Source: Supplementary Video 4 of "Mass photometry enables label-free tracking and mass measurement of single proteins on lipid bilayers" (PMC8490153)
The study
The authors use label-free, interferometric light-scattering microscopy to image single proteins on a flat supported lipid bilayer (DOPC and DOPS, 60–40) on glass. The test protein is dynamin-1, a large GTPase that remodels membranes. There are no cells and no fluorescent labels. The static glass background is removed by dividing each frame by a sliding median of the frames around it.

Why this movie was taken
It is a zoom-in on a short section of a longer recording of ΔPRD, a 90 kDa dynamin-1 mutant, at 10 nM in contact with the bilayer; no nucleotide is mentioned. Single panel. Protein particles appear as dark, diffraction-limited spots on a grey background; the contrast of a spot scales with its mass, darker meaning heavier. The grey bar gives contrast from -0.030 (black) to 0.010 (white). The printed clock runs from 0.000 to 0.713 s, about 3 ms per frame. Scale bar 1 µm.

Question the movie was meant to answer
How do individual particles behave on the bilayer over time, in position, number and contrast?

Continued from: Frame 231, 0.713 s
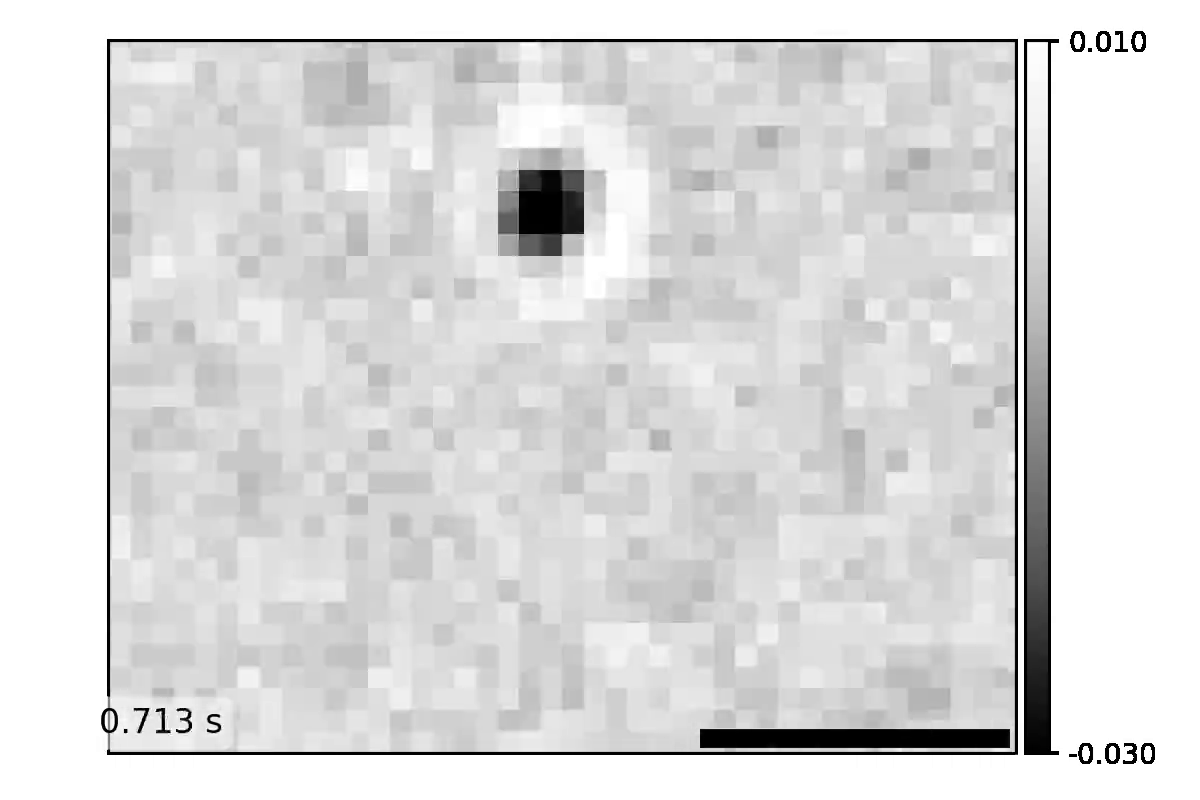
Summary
Dynamin-1 lacking its proline-rich tail can still bind anionic lipid through its PH domain and self-associate through its stalks. On this flat bilayer, ΔPRD particles diffuse sideways, exchange with their surroundings and, apparently once, assemble. Two well-separated particles are present at 0.000 s; others then appear and vanish by landing and unbinding or by crossing the field edge. Two particles close to about 0.45 µm by 0.260 s, nearly blend at 0.307 s, part slightly by 0.316 s, close again and are replaced by one darker spot by 0.326 s. That compact spot, its core at the dark limit, lasts to 0.713 s, about 385 ms, consistent with a stable oligomer. A lighter companion, clear from 0.288 s, stays near it without joining, then is gone by 0.527 s, probably by detaching. Four particles are present at 0.524 s but only the oligomer is clear at the end. I see no disassembly, and nothing here tests GTP-driven constriction or fission.

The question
The movie answers this partly. Position is clearest. The two long-lived light particles diffuse at about 0.6–0.8 µm²/s, the two that merge at about 0.16 and 0.37, and the oligomer at about 0.24. So lighter particles are faster here, but not in strict order of mass, and five tracks cannot prove a rule. Number fluctuates, from two particles at 0.000 s to four at 0.524 s and one at 0.713 s, but edge crossing often cannot be separated from binding or unbinding. Contrast is fairly steady within most tracks: fitted depths are about 0.020 for the light particles, and 0.023 and 0.030 for the two that merge. Its main change is the merger between 0.316 and 0.326 s, where two spots (compare 0.276 s) become one darker one (0.471 s onward). The oligomer's depth, judged from its unclipped flanks, is about 0.053, matching the sum of the two. Without calibration I cannot assign subunit numbers, and clipping would hide a small gain or loss. The sliding median may also hide immobile protein, and the fast bright-and-dark flashes near the field edge at 0.586 s and after 0.670 s are probably scatterers above the membrane, not bound ΔPRD.

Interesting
First, the merger conserves contrast: 0.023 plus 0.030 gives about 0.053, as expected if two whole assemblies join. I am fairly confident of the merger. The approach just before it, at about 0.27 µm, never became one spot, so it says nothing about failed contacts. Stalk-interface mutants and many scored encounters, with unclipped contrast, would show how often contact leads to binding.

Second, the oligomer outlasted every lighter particle that arrived after it formed, suggesting that extra lipid contacts prolong binding. Confidence is low to moderate: there is one oligomer, and the companion itself stayed about 240 ms. Lifetimes sorted by mass, in a wider field and across DOPS fractions or PH-domain mutants, would separate avidity from chance.

Third, one spot near the upper edge is dark in roughly 50 of the 231 frames, from about 0.1 s to 0.707 s, always within roughly 0.1 µm, and is often bright in between; most other places are dark in only a few frames. It looks like a site that repeatedly holds dynamin, perhaps a bilayer defect. I am confident that the site is real, but not of its cause, since a fixed flaw on the glass could also flicker after background subtraction. Unsubtracted data, different median windows, a protein-free control and maps of repeated visits would test it.

